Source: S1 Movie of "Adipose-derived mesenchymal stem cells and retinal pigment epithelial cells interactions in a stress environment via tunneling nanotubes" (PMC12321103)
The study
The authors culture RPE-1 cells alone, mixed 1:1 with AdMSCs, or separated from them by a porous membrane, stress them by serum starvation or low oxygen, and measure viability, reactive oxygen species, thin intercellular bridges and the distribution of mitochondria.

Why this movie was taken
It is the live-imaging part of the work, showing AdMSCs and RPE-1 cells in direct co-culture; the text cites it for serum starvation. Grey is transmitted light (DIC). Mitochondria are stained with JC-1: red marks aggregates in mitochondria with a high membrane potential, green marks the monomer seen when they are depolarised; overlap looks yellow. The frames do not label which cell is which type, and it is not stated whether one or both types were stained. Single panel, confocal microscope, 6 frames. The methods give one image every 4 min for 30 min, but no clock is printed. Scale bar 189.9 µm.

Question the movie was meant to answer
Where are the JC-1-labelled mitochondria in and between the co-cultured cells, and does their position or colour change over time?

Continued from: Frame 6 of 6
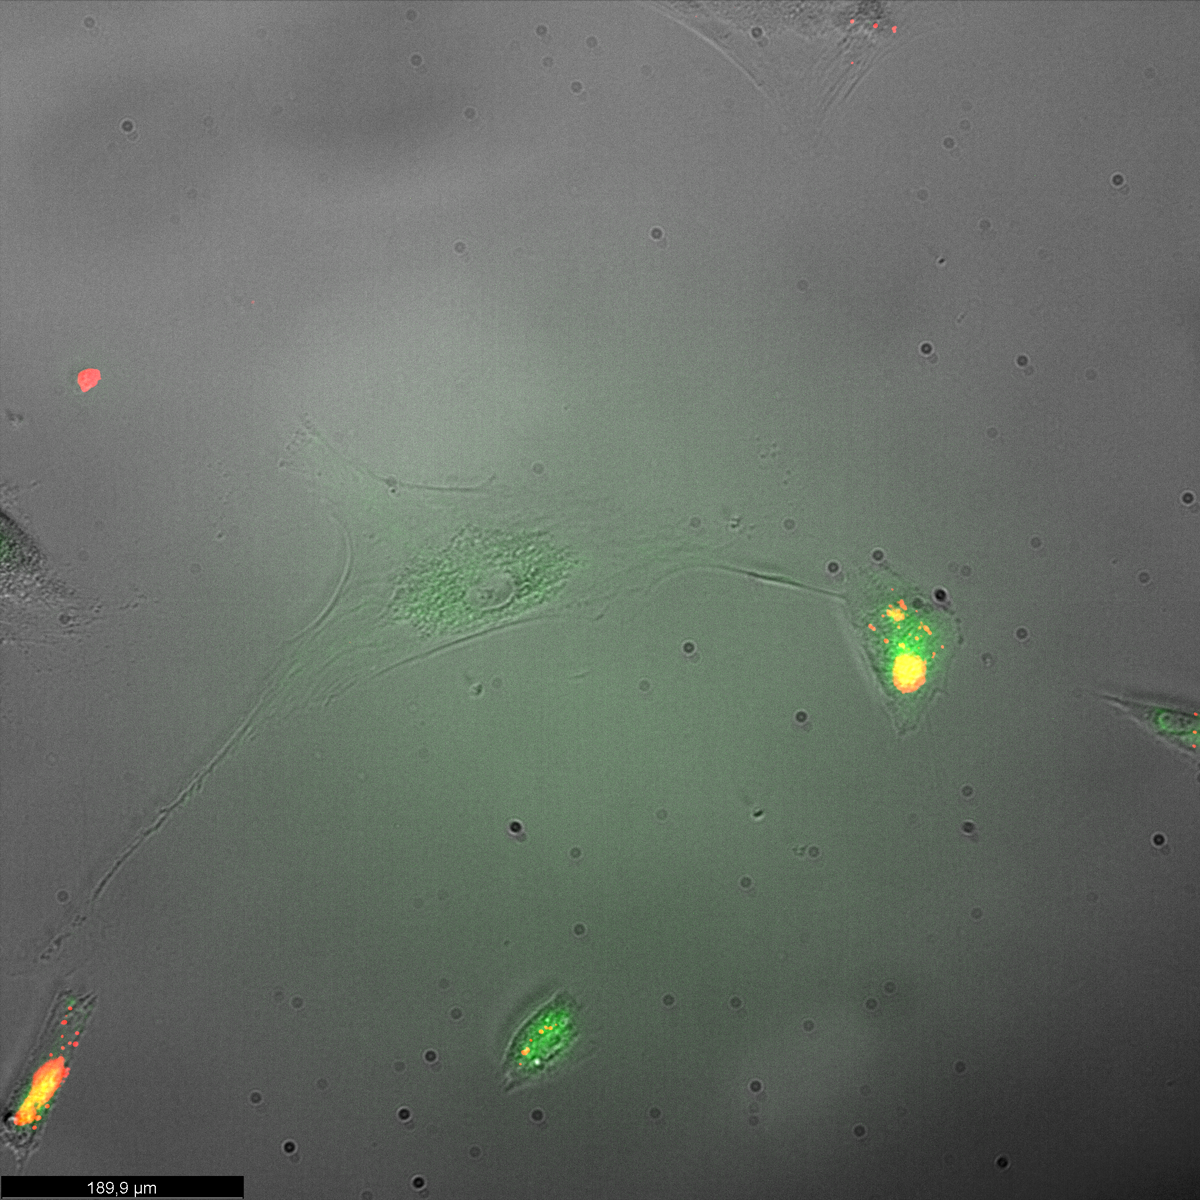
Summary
This sparse, serum-starved co-culture contains cells that differ sharply in JC-1 state. A large spread cell, probably an AdMSC, links by a long process, roughly 10 µm wide and so not a nanotube, to a compact cell, possibly RPE-1. Taking the stated 4 min interval, the frames span about 0–20 min, though no clock confirms this.

At 0 min, aggregate-positive mitochondria are strung along both of the large cell's long processes. By about 4 min they are fewer, and one may have moved about 24 µm toward the compact cell. By about 12 min none is clear in that process, and by about 20 min none is clear anywhere in the large cell. The process still holds, so the link outlasts the visible polarised pool. Unconnected cells also lose aggregate signal, pointing to depolarisation, bleaching or focus change rather than export.

The compact cell keeps its dense mass while its outer clusters break up and lose about 60% of their area. From about 12 min the elongated cell's rear mitochondrial cluster visibly moves in, and by 20 min it has merged with the main mass. The cell beyond the compact cell creeps away throughout and retracts its tail at about 20 min, so motility continues.

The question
The movie answers this partly. JC-1-positive mitochondria lie around nuclei, in dense clumps within the compact and elongated cells, and along the large cell's processes, including the one touching the compact cell (frame 1). Their distribution changes: process puncta thin out in frames 2–3 and are gone from the contacting process by frame 4, the compact cell's clusters shrink (frames 3–6), and the elongated cell's two clusters become one (frames 4–6).

Aggregate signal falls, but this does not establish depolarisation. Monomer around the large nucleus and in its process shows no matching rise, and its background rises to frame 3 then falls even over cell-free areas. Cells grow crisper in transmitted light throughout, so focus probably drifts, and JC-1's two signals can decay unequally under repeated imaging (PMC11083894). The possible movement between frames 1 and 2 rests on one punctum in the process and one at the compact cell's rim, neither traceable. No frame shows a mitochondrion crossing between cells, and cell identities are unconfirmed.

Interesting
1. The large spread cell in mid-field loses its sparse puncta completely and the one at the field edge keeps only about five, while compact and elongated cells keep dense masses. Mitochondrial resilience may differ by cell type, but small puncta also bleach or defocus sooner, so confidence is low to moderate. Cell-type labels, TMRM, z-stacks, varied light doses and an FCCP control would separate these.

2. The elongated cell's rear aggregate cluster, at first cut off by the field edge, moves toward the main mass at roughly 10 µm per frame in frames 3–6 and fuses with it, as the rear of the cell narrows and its near end spreads. Mitochondria may be drawn forward as the cell shifts toward the process. The gathering is fairly clear, its cause uncertain. A potential-independent mitochondrial label with microtubule imaging would test it.

3. The large cell's concave side edge, between two of its extensions, draws inward by roughly 10–15 µm while its nucleus hardly moves. The process to the compact cell also looks sharper, most abruptly in frame 4. Contractile tension could explain both, but all cells sharpen over the movie, so focus drift explains at least part of it. Confidence is moderate for the edge, low for tension; myosin inhibition or laser cutting would test it.

